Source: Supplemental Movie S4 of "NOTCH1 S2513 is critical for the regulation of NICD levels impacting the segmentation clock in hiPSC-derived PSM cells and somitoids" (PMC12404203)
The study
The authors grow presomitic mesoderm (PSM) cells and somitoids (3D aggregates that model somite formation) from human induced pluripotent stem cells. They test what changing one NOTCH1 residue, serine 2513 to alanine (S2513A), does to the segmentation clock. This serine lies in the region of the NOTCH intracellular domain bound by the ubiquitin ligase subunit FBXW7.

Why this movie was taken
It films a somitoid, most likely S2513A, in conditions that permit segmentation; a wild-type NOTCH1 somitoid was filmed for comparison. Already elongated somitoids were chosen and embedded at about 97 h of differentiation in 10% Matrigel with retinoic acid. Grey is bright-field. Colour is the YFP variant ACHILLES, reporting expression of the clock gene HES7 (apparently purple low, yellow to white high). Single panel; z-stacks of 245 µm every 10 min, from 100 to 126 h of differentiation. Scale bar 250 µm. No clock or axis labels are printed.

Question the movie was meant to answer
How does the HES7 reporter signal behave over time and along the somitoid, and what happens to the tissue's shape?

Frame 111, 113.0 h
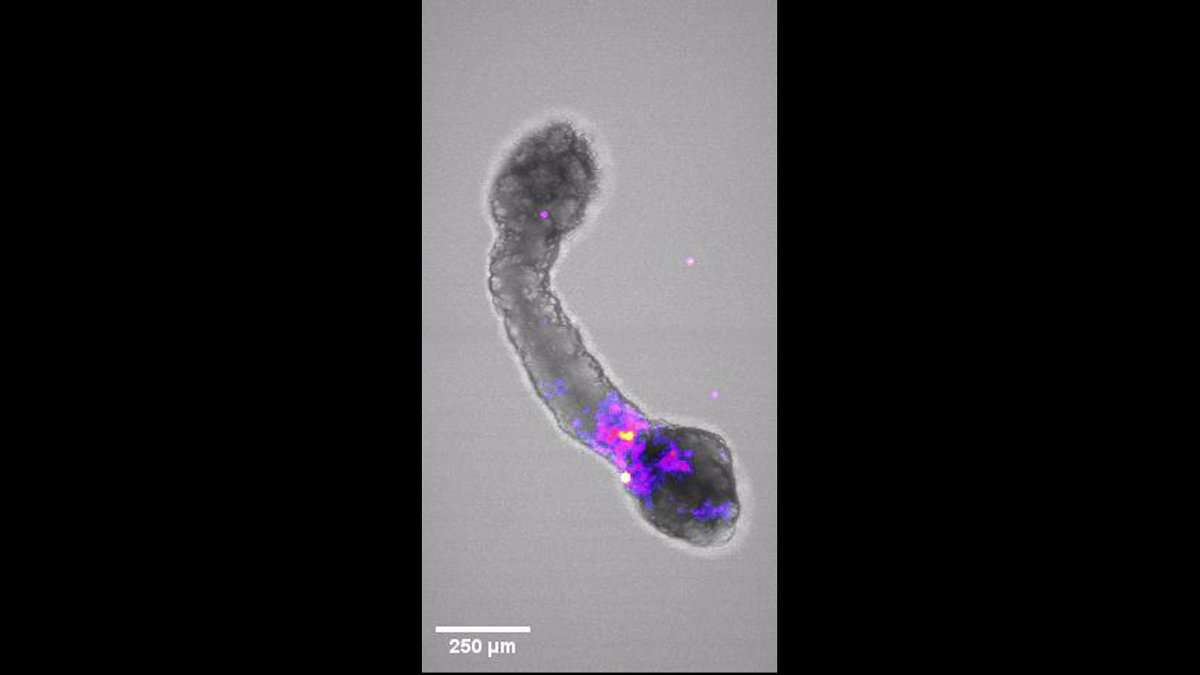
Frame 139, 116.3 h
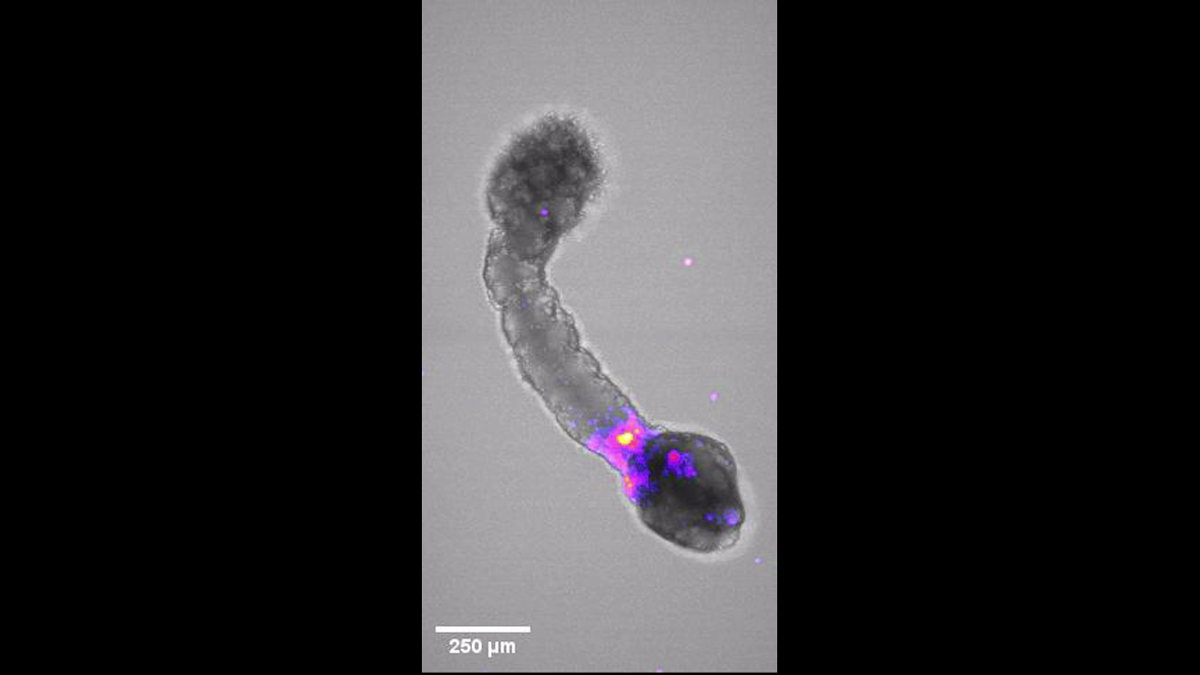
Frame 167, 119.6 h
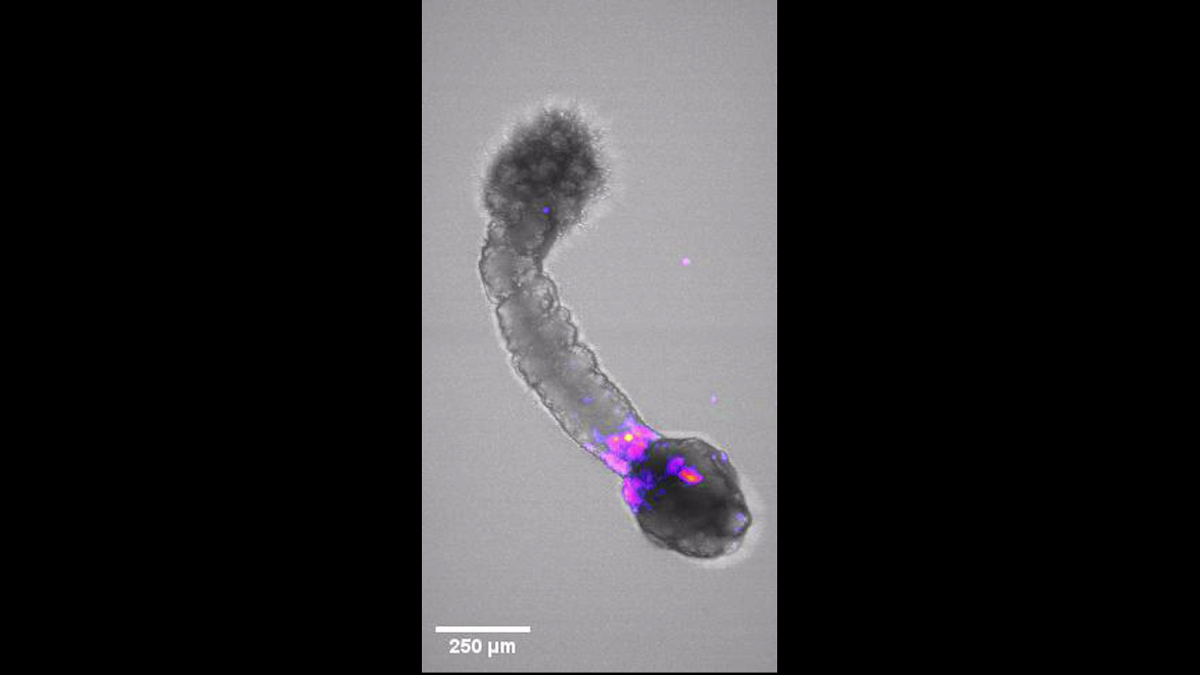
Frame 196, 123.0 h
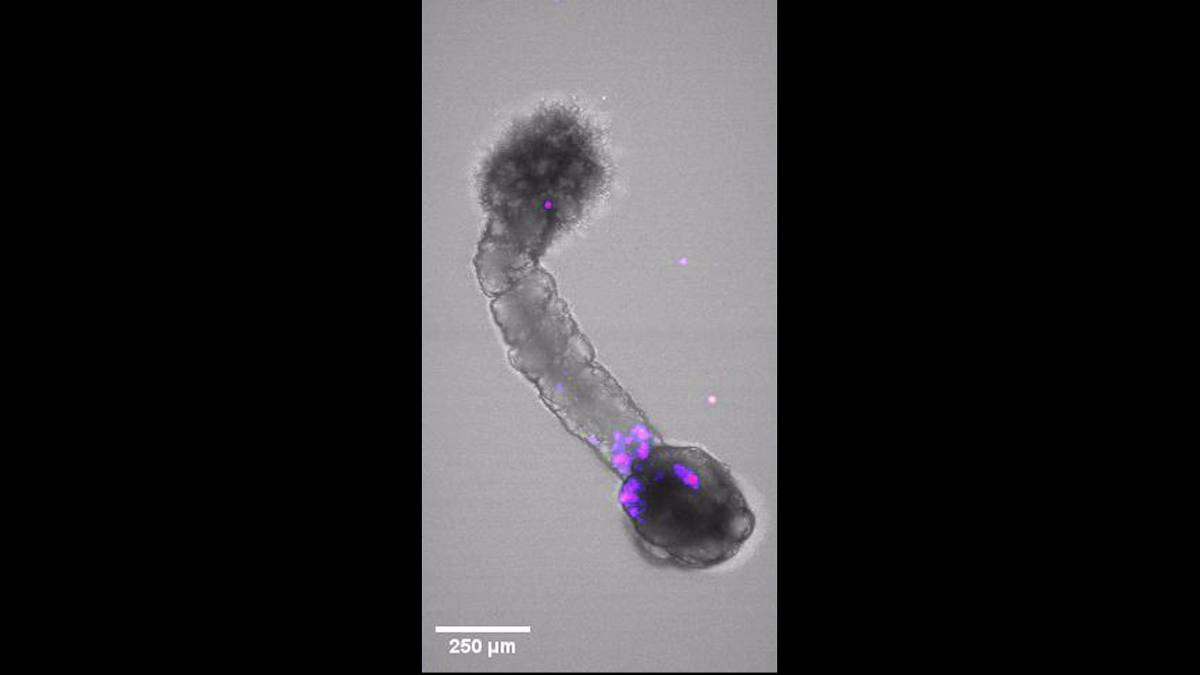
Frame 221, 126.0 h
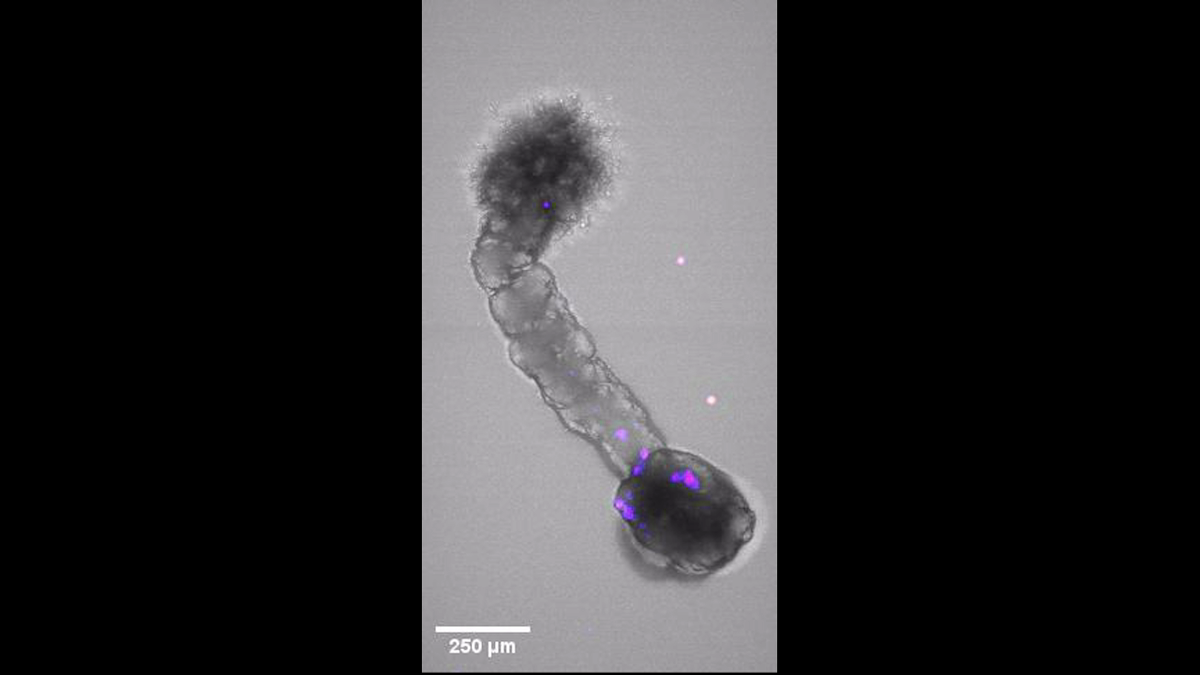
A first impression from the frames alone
One HES7 domain breaks into islands that keep partly common timing while the largest island stops cycling. Frames: after about 116 h the junction, flank and inner cluster are increasingly separated by dim or silent tissue. The inner cluster brightens sharply at 119.3-119.6 h and the flank rises faintly with it, while the junction only runs down; inner and flank groups then fall together to about 121.5-122.2 h. Known: NOTCH coupling needs cell contact, and isolated PSM cells can oscillate under some conditions. Inference: the islands may keep a phase inherited from the joined domain, with the junction drifting out or leaving the PSM state. This is a natural test of autonomy versus coupling inside one sample. Dim connecting cells or a shared imaging fluctuation could also explain it.

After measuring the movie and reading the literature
Split clock patches keep time; neck stops cycling
In one mutant human somite organoid the zone of clock-gene expression shrinks and breaks up; two of three patches make one more pulse on the shared 4.5-hour schedule, while the core of the largest patch, at the neck, fades without pulsing.

What cannot be tested comes first. With no raw stacks, nuclear marker, PSM marker, cut or NOTCH inhibitor, this movie cannot say whether the patches are coupled, what cells they are, or why the junction stops. There is one embedded mutant movie.

Within that limit, the reader saw something real. Late in this S2513A somitoid the HES7-reporter domain shrinks and breaks up. I un-mixed colour from bright-field and followed junction, flank and inner cluster with moving regions. While joined, all three pulse four times at roughly 4.5 h intervals, the flank 0.2-0.8 h behind the inner cluster. Two of three patches, inner and flank, then pulse a fifth time at 119.2-119.3 h, 1.66- and 1.43-fold above neighbouring times. The junction, still the largest, only runs down: detrended amplitude 0.02 against 0.46 and 0.31. Moving edges and capping bright pixels keep the contrast. Evidence is strong for the flank (p=0.001-0.002) and moderate for the inner cluster (p=0.009-0.036, uncorrected). A weak anterior-left edge of the junction may still cycle. Off-tissue spots correlate negatively with the patches, which excludes shared brightening but not local focus change.

The claim of timing kept after separation fails on order. The flank touches the junction until 119.5 h, and the gap beside the inner cluster is 17% positive at the fifth pulse; three clean islands exist only from 120 h. After that no pulse is secure. One shared pulse is expected either way, since scrambling takes about 5-8 cycles without NOTCH coupling in zebrafish. 'Separate' also means only below the display floor in a dark, projected bulb.

In the one WT embedded movie a small rim patch detaches as its bridge dims from 51% to 7% positive, yet peaks at 118.5 and 122.3 h with the main domain at 118.3 and 122.5 h. Patch formation is therefore not mutant-specific. The WT neck weakens strongly but was still cycling at 117-122 h.

The best account is ordinary: a dwindling clock-competent pool leaves roughly in-phase remnants while junction cells mature or are damped. The paper reports damping, higher troughs and fewer cycles, and leaves PSM depletion open. Its stills show the islands; its analysis uses one axis, and I found no mention of them. In-phase separate foci, even physically separated, are known in mouse PSM cultures.

What remains is modest: in 1 of 1 mutant movie, an anterior trace can miss posterior cycling. Per-region traces of the other mutant somitoids, raw stacks and TBX6 staining would decide.

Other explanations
1. Hidden continuity (about 50%; compatible with the above): linking cells below the display floor of 3 on a 3-16 bar, or hidden by the darkening bulb (grey 147 to 46) or projection. For: gap 17% positive at the fifth pulse. Against: gap about empty at 120.5-126 h while the inner cluster stays visible in the dark bulb. Test needed: raw stacks; cannot be run.
2. Junction damped by high NICD in the mutant rather than by maturation (about 35% as main cause for the junction). For: the paper's higher troughs and damping; WT neck still cycling. Against: the WT neck also weakens much more than its posterior domain (0.20 against 0.44-0.59 in 117-122 h), favouring position or maturation. One sample per genotype.
3. Stable bright dying cells or debris masking a junction cycle (about 15%). For: persistent blobs at junction and flank. Against: capping bright values leaves amplitude 0.04-0.05.
4. Frame-wide intensity fluctuation (under 5%): spots do not rise with the pulse. Local focus change (about 10%) not excluded.
5. Noise or region choice for the inner/flank pulse (under 10%): edge shifts and AR(1) test against it; inner p=0.036 in the narrower window is only moderate.

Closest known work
Nearest: PMC4752819 (Tsiairis & Aulehla 2016; passages opened). Mouse PSM re-aggregates form several foci oscillating in phase; even physically separated aggregates from one cell pool stay in phase. It cites Maroto 2005 (not opened) for wave patterns persisting in cut PSM fragments. Same: several patches, common timing, shared origin. Differs: mouse, made by mixing cells.
PMC5869006 (Matsumiya 2018; passages opened): foci in fused mouse ES-derived colonies oscillate in phase; colonies fuse rather than fragment.
PMC11643631 (Rohde 2024; passages opened): isolated zebrafish PSM cells oscillate, slow and arrest on an intrinsic timer.
PMC4654481 (2015; passages opened): synchrony lost over about 5-8 cycles without NOTCH coupling.
PMC9050736 (Sanaki-Matsumiya 2022; passages opened): parent somitoid protocol; waves lost with DAPT.
PMC12404203: source paper.
Left as new: only the description, in one human S2513A somitoid, of a domain fragmenting spontaneously, with posterior patches pulsing once more after the junction core has stopped.

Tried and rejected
Shared frame-wide brightening (rejected; spots fall rather than rise with the patches). Region-edge leakage and bright-pixel domination (rejected for the junction core, not for its anterior-left edge). Sixth cycle after full separation (not secure). Islands already isolated at the fifth peak (rejected). Island formation as mutant-specific (rejected; WT has one small patch). Not run: single-cell tracking, local focus test, raw stacks, other mutant somitoids.

